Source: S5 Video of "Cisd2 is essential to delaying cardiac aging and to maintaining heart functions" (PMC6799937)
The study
The authors compare wild-type mice, mice lacking Cisd2 (knockout) and mice carrying extra copies of Cisd2 (transgenic), examining heart structure, electrical and mechanical function, and calcium handling and contraction in isolated adult heart muscle cells. Cisd2 is a small iron-sulfur protein found in the endoplasmic reticulum and the mitochondrial outer membrane.

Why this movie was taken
It is one of three companion movies (wild type, knockout, transgenic) of spontaneous beating, used as examples for the measurement of contractility as cell shortening. This one shows a representative primary cardiomyocyte isolated from an adult male Cisd2 knockout mouse, 3 months old. Single panel, greyscale: a bright cell on a dark background. The caption names no dye or marker, so what the brightness reports is unsure; the separate calcium-wave movies used Fluo-4 AM. No clock or scale bar is visible in the frames supplied, and frame interval and scale are not stated.

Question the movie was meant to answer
Does this isolated cell change length on its own, by how much, and with what rhythm?

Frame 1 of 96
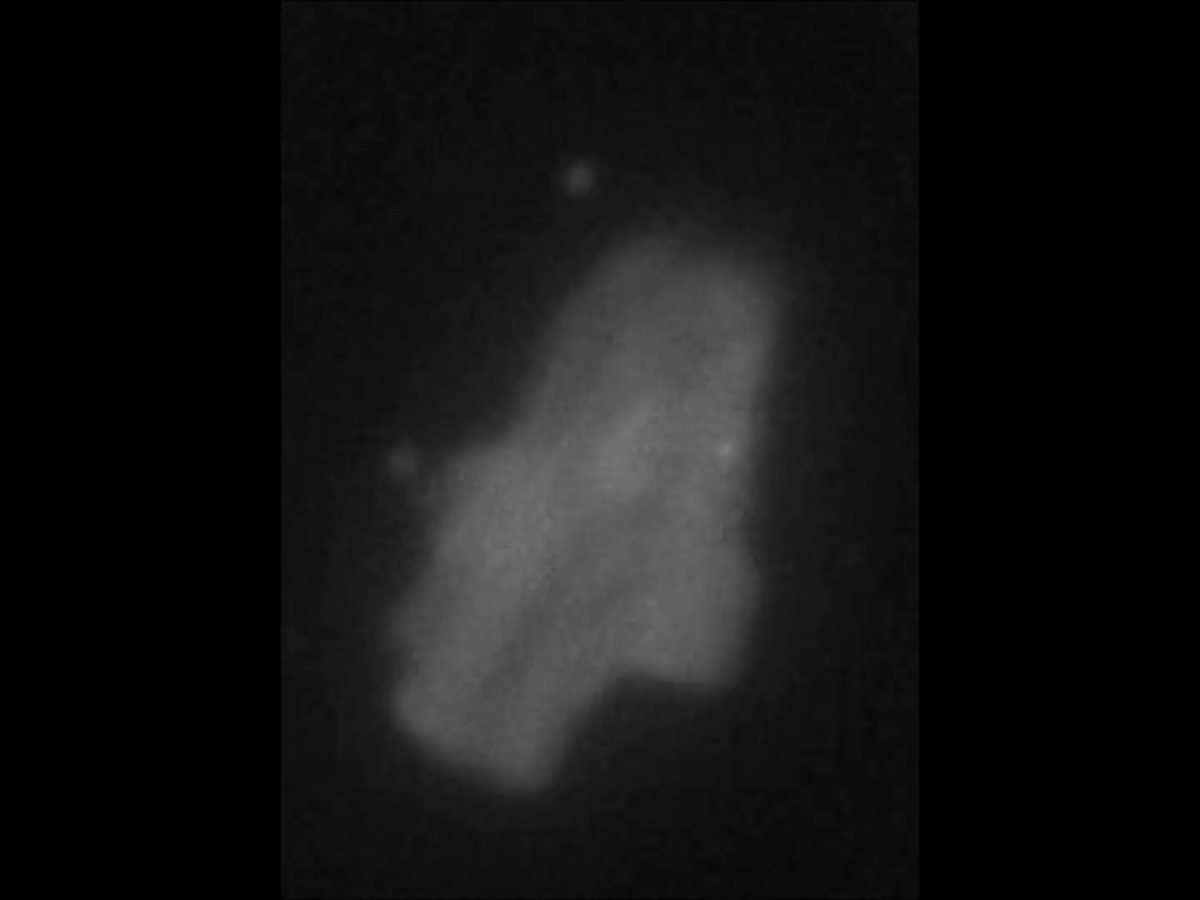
The subject is a single heart muscle cell from a Cisd2 knockout mouse, built to shorten along its long axis and cut off from the neighbours that would normally pace it. Its ends are blunt and stepped, with a notch between two lobes at one end, as expected of an adult ventricular myocyte whose branches once met other cells at intercalated discs. In such cells generally, an action potential opens L-type calcium channels, the entering calcium triggers ryanodine receptors on the sarcoplasmic reticulum, and the released calcium lets myosin pull on actin. SERCA and the sodium-calcium exchanger then clear the calcium, and the cell re-lengthens. Cisd2 sits on the ER and mitochondrial outer membrane and is reported to bind Serca2a in cardiomyocytes (PMC7731030), so its loss could disturb calcium reuptake, ATP supply or both. Spontaneous beats in an isolated myocyte often start from calcium leaking out of an overfilled store, which makes their rhythm informative.

Whether the cell is resting or contracted here cannot be told from one frame. It is not balled up in hypercontracture and no bright band crosses it, but its un-notched end is rounded and blurred and the bright spot on its flank is smeared, which would fit a cell caught moving or shortened. Brighter patches in mid-cell could be nuclei or simply thicker cytoplasm. With the label unnamed, brightness cannot be read directly as calcium.

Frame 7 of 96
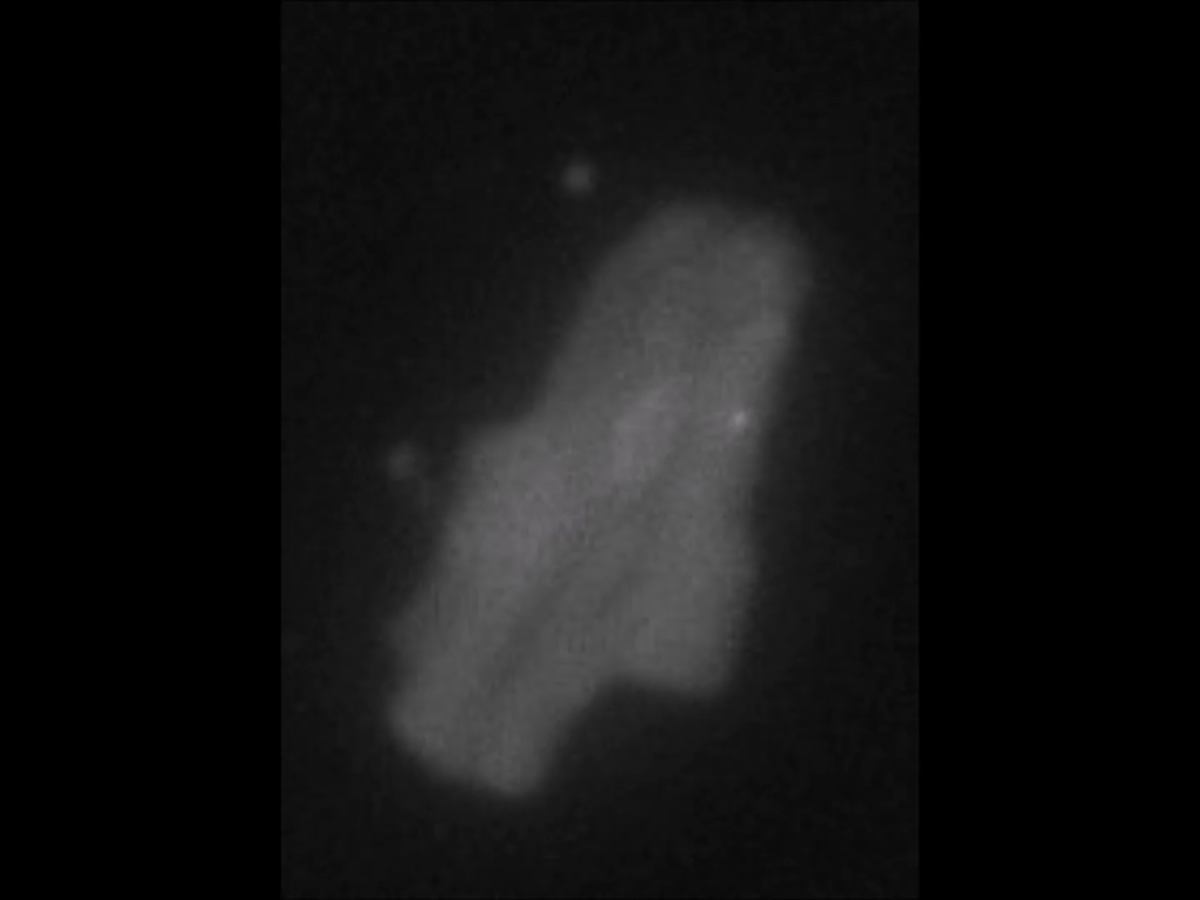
The knockout myocyte is relaxing: it has re-lengthened by roughly a tenth along its long axis, so the first frame caught it contracted and its outline should not serve as the resting length. The un-notched end pushed outward most, the notched end about a quarter as far, and the bright spot on the flank travelled an intermediate distance. The stretches on either side of that spot lengthened by broadly similar fractions, about 7% and 11%, so sarcomeres all along the cell probably lengthened together while the notched end stuck better to the dish. Stationary particles beside the cell rule out drift.

In heart cells generally, this happens as SERCA and the sodium-calcium exchanger lower calcium, cross-bridges detach, and compressed titin and microtubules push the cell back out. The signal per area falls by about 9%, but the signal summed over the cell falls only about 3–5%, so much of the dimming is probably a thinner, less compacted cell. Falling calcium could supply the rest if a calcium dye is present. Whether relaxation is complete, or slowed by Cisd2 loss, cannot be judged from these two frames.

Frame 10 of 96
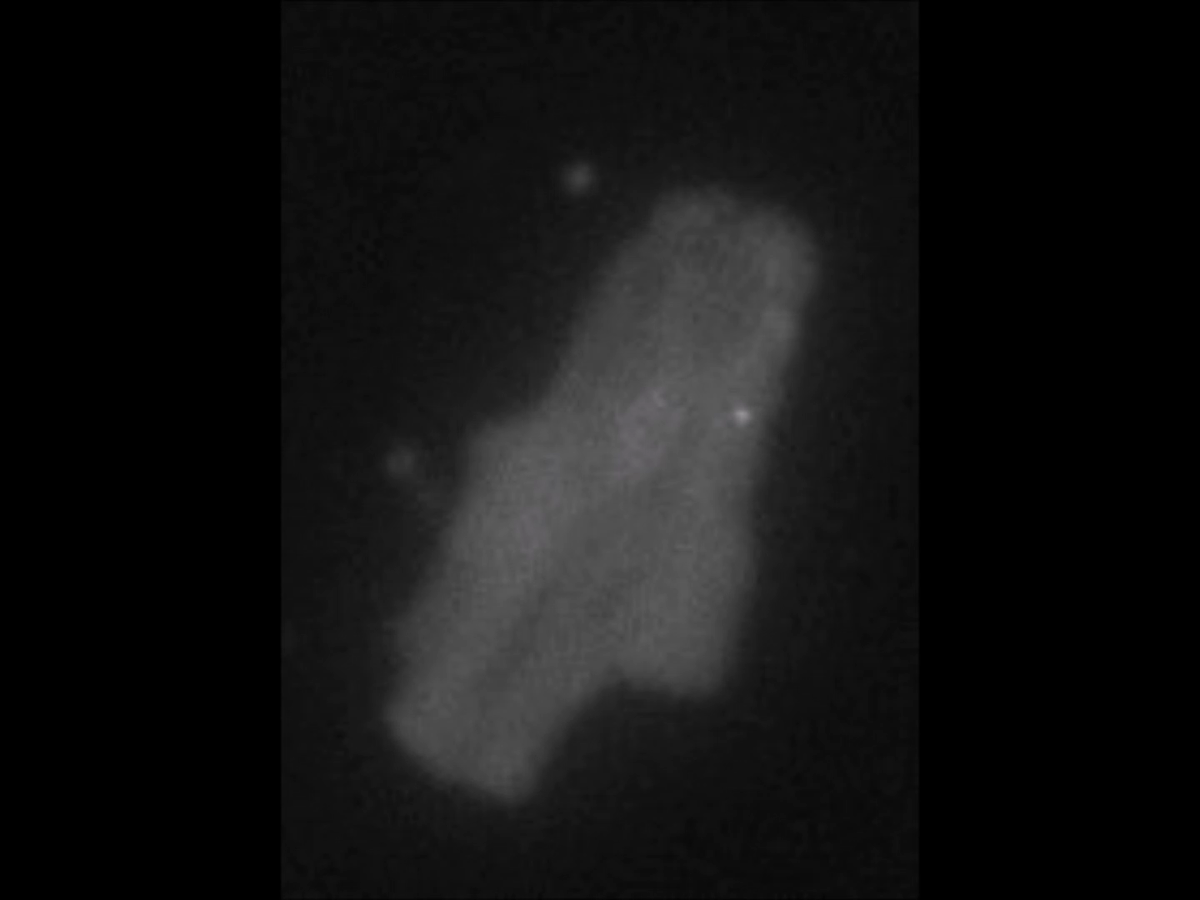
The knockout myocyte is still relaxing, so the previous frame did not show its full resting length. It has gained about another 3% along its long axis, less than in the earlier interval. Most of the gain is again at the un-notched end, while the flank spot advances only a little and the notched end creeps slightly outward. This gradient supports distributed sarcomere lengthening against uneven attachment to the dish.

The un-notched end and flank spot also look crisper, perhaps because the cell is moving more slowly or has flattened into focus. The smaller gain fits the late phase of relaxation, when few cross-bridges remain and elastic recoil is nearly spent. The signal dims throughout the cell, most in its middle, and its whole-cell sum falls by about 4%. Thinning alone would spread the same label over a larger area without lowering that sum, so falling calcium is a reasonable guess if a calcium dye is present. The lengthening arrives in one step after repeated images, so neither a pause nor a relaxation rate should be inferred.

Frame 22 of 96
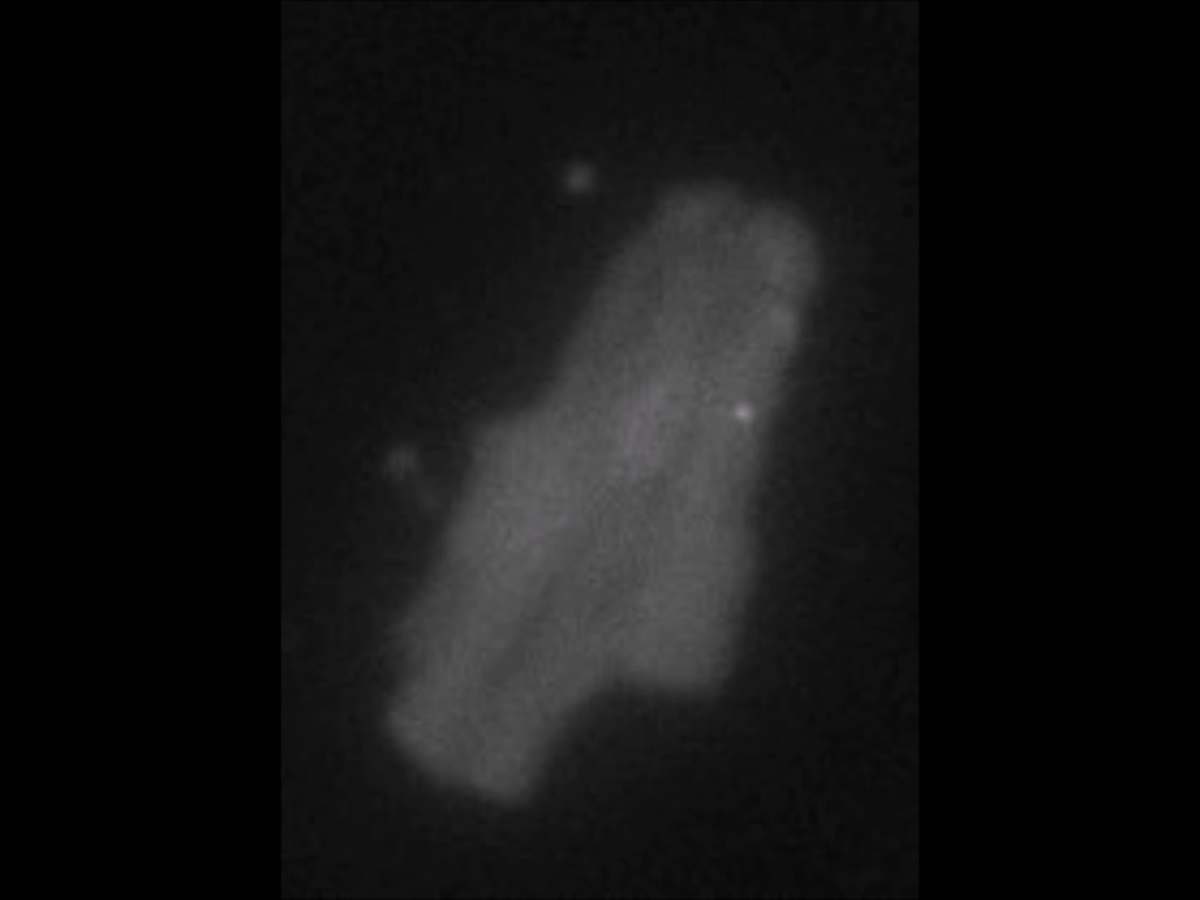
The knockout myocyte has almost finished relaxing and now sits in what looks like the quiet interval between beats. It gains only about 1% in length: the un-notched end and flank spot creep slightly outward in small steps, while the notched end barely moves. This slow tail suggests that few cross-bridges still pull and that elastic recoil is near balance, although a little residual tension cannot be excluded.

This outline is a better resting reference. Against it, the cell in the first frame was shortened by about 12%, a minimum because that frame may not have caught peak contraction.

No local twitch or travelling band of shortening appears, and the signal stays nearly steady, so there is no sign of a calcium wave strong enough to move the cell. In ventricular myocytes generally, inward-rectifier potassium current holds the membrane at rest while SERCA refills the store. The next spontaneous beat probably awaits store release, but that is not visible here.

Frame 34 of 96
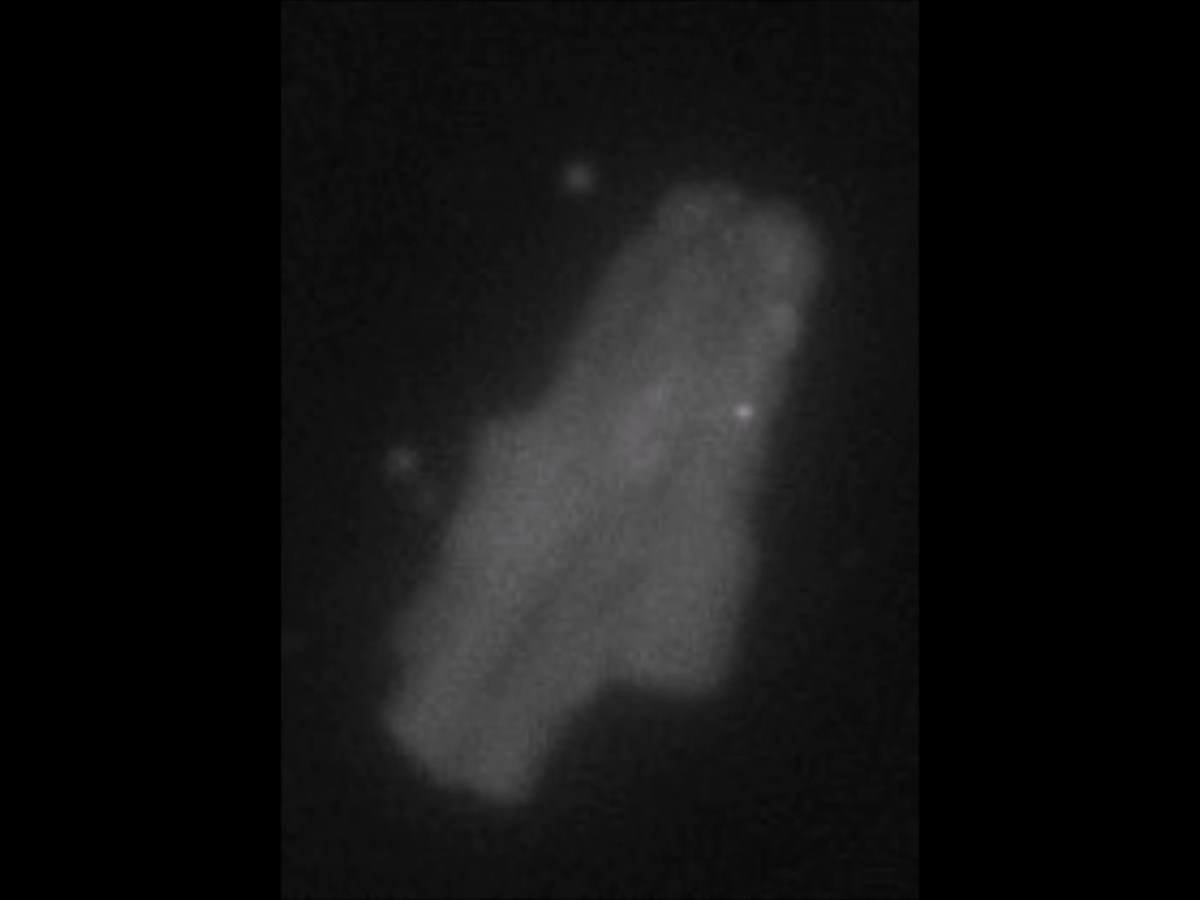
The knockout myocyte stays relaxed and holds its resting length. Both ends and the flank spot drift outward by no more than about 0.3% of cell length, so the slow re-lengthening has essentially ended and the previous outline is a sound reference for shortening. A steady length suggests that any remaining cross-bridge pull is balanced by elastic recoil; it does not show that calcium has reached its lowest level.

No edge twitches and no bright band crosses the cell, and the whole-cell signal holds steady to within about half a percent. If the store is leaking calcium as sparks, as resting myocytes commonly do, the release is too small or too local to move the cell or show up in this signal. The brighter patches and dark lengthwise streaks keep their places, as fixed internal structure would.

Each image is shown three times, so this stretch of stillness rests on only four new images. Without a frame interval or a second beat it gives neither a rate nor a rhythm, and cannot be attributed to Cisd2 loss.

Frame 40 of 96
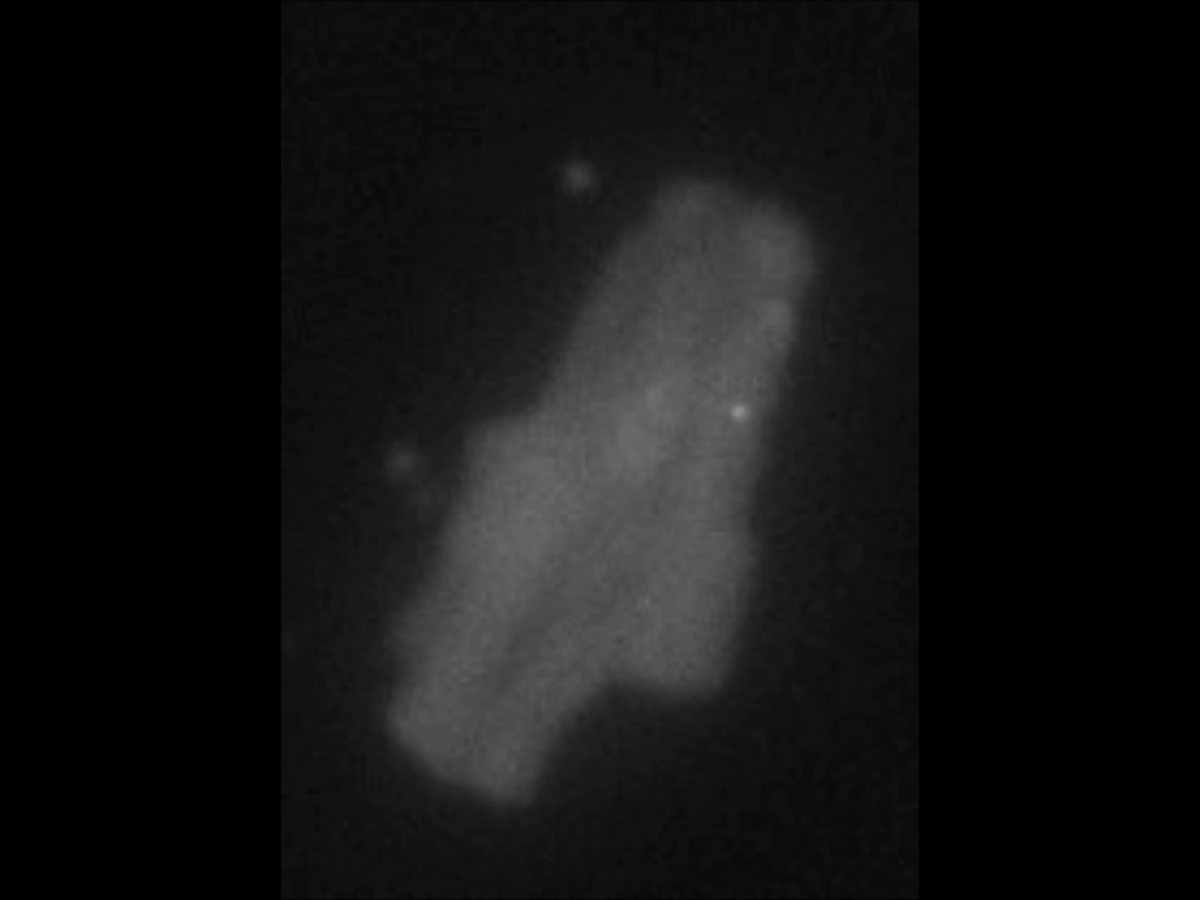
The knockout myocyte is leaving its quiet phase, probably at the very start of another spontaneous contraction. It is unchanged at first, then its signal steps up almost everywhere: the whole-cell sum rises by about 5%, slightly less beyond the bright spot than elsewhere. Length falls by less than 1%, so the brightening comes before any clear shortening. The un-notched part and the spot also lean away from the spot's flank by 2–3% of the local width, with no widening to speak of.

Thickening or defocus would redistribute the label within the image without raising the summed signal this way, and neither the background nor the neighbouring particles brighten to match. A real rise in the label's signal is therefore likely. If it is a calcium dye, calcium has risen through most of the cell and is beginning to bind troponin before cross-bridges shorten the cell, the order expected of excitation-contraction coupling. No front is visible, so the images cannot say whether store release or an action potential raised it. Uneven activation or attachment could explain the lean. Clear shortening next would confirm a beat; its absence would suggest a weak or aborted contraction.

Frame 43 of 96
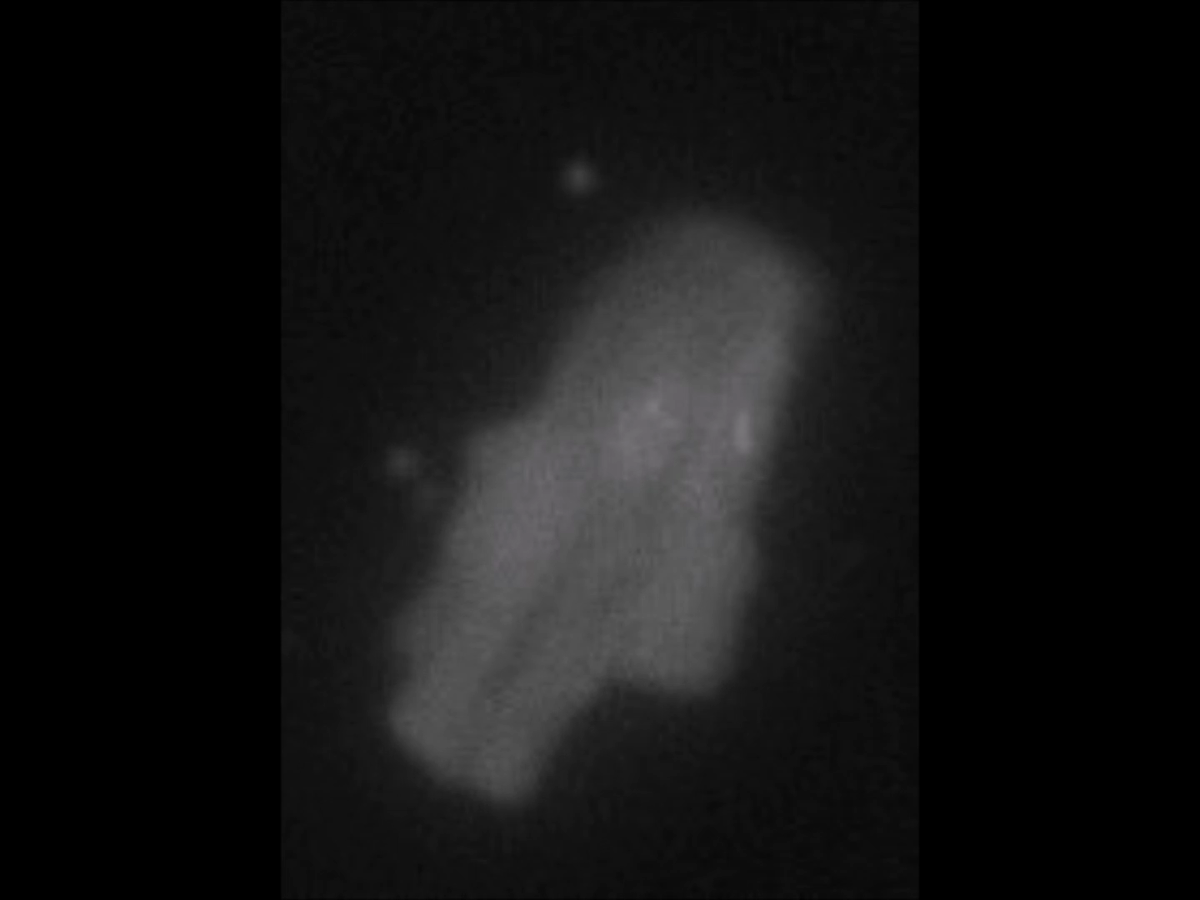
The knockout myocyte has now contracted as a whole, so the change in the previous frame was the onset of a real spontaneous beat. The un-notched end has pulled in by about 5% of cell length, the flank spot has moved roughly half as far, and the notched end barely moves. The parts on both sides of the spot have shortened, by about 7% beyond it and 4% toward the lobes, so sarcomeres along most of the cell have been recruited against better-attached lobes. The un-notched end has also swung from its lean to the opposite side, toward the spot's flank, so the pull is uneven across the cell's width.

The flank spot is drawn into a streak along the long axis and the tip is rounded and blurred. The cell was therefore moving fast during the exposure, either shortening or already re-lengthening, and 5% is likely an underestimate of peak shortening. Calcium-bound troponin is presumably freeing actin for myosin cross-bridges.

The whole-cell signal rises only another 1–2%. The main rise preceded the shortening, which supports calcium leading contraction if the label is a calcium dye. The extra brightening beyond and beside the spot could be thickening or the swing itself. No wavefront resolves whether store release or an action potential triggered the beat.

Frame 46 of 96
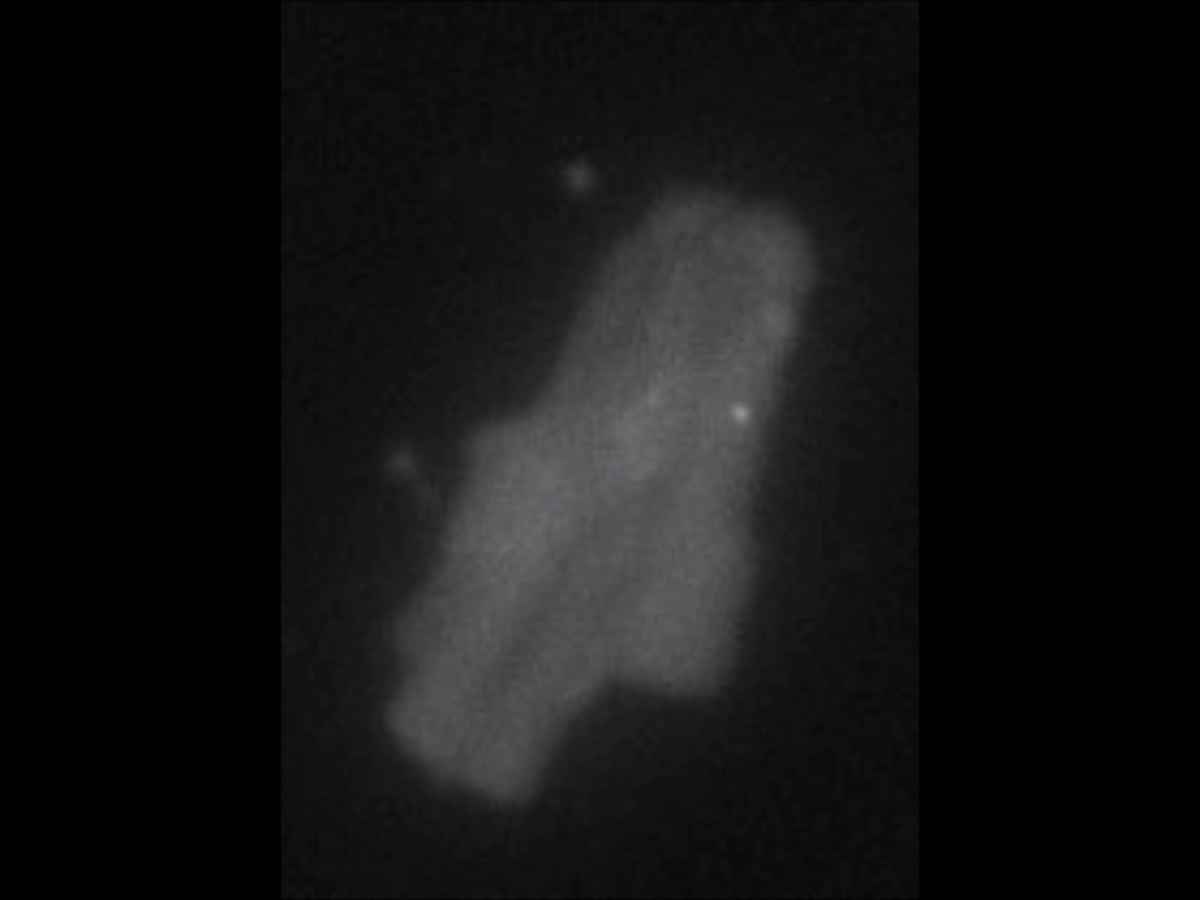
The knockout myocyte is re-lengthening, so its second beat has already turned from contraction to relaxation. The un-notched end pushes back out by about 4% of cell length and swings back across, the flank spot follows, and the notched lobes hardly move. The cell is now only about 1% short of its resting length, so most cross-bridges have presumably let go. The spot is compact again, which supports motion blur as the source of its streak. Peak contraction may have been missed, and the smaller observed shortening does not show a weaker beat than the first.

The signal has not recovered with the length. Its whole-cell sum falls only slightly and stays about 5% above the quiet phase, whereas after the first beat it had returned to within about 1% once the cell was this long. Thinning or thickening would not raise the sum. If a calcium dye is present, calcium may remain raised enough to leave some tension, either because it is still being cleared or because it is still leaking.

The two beats are separated by about 13 new images, since each is shown three times. That proves repetition, not regularity.

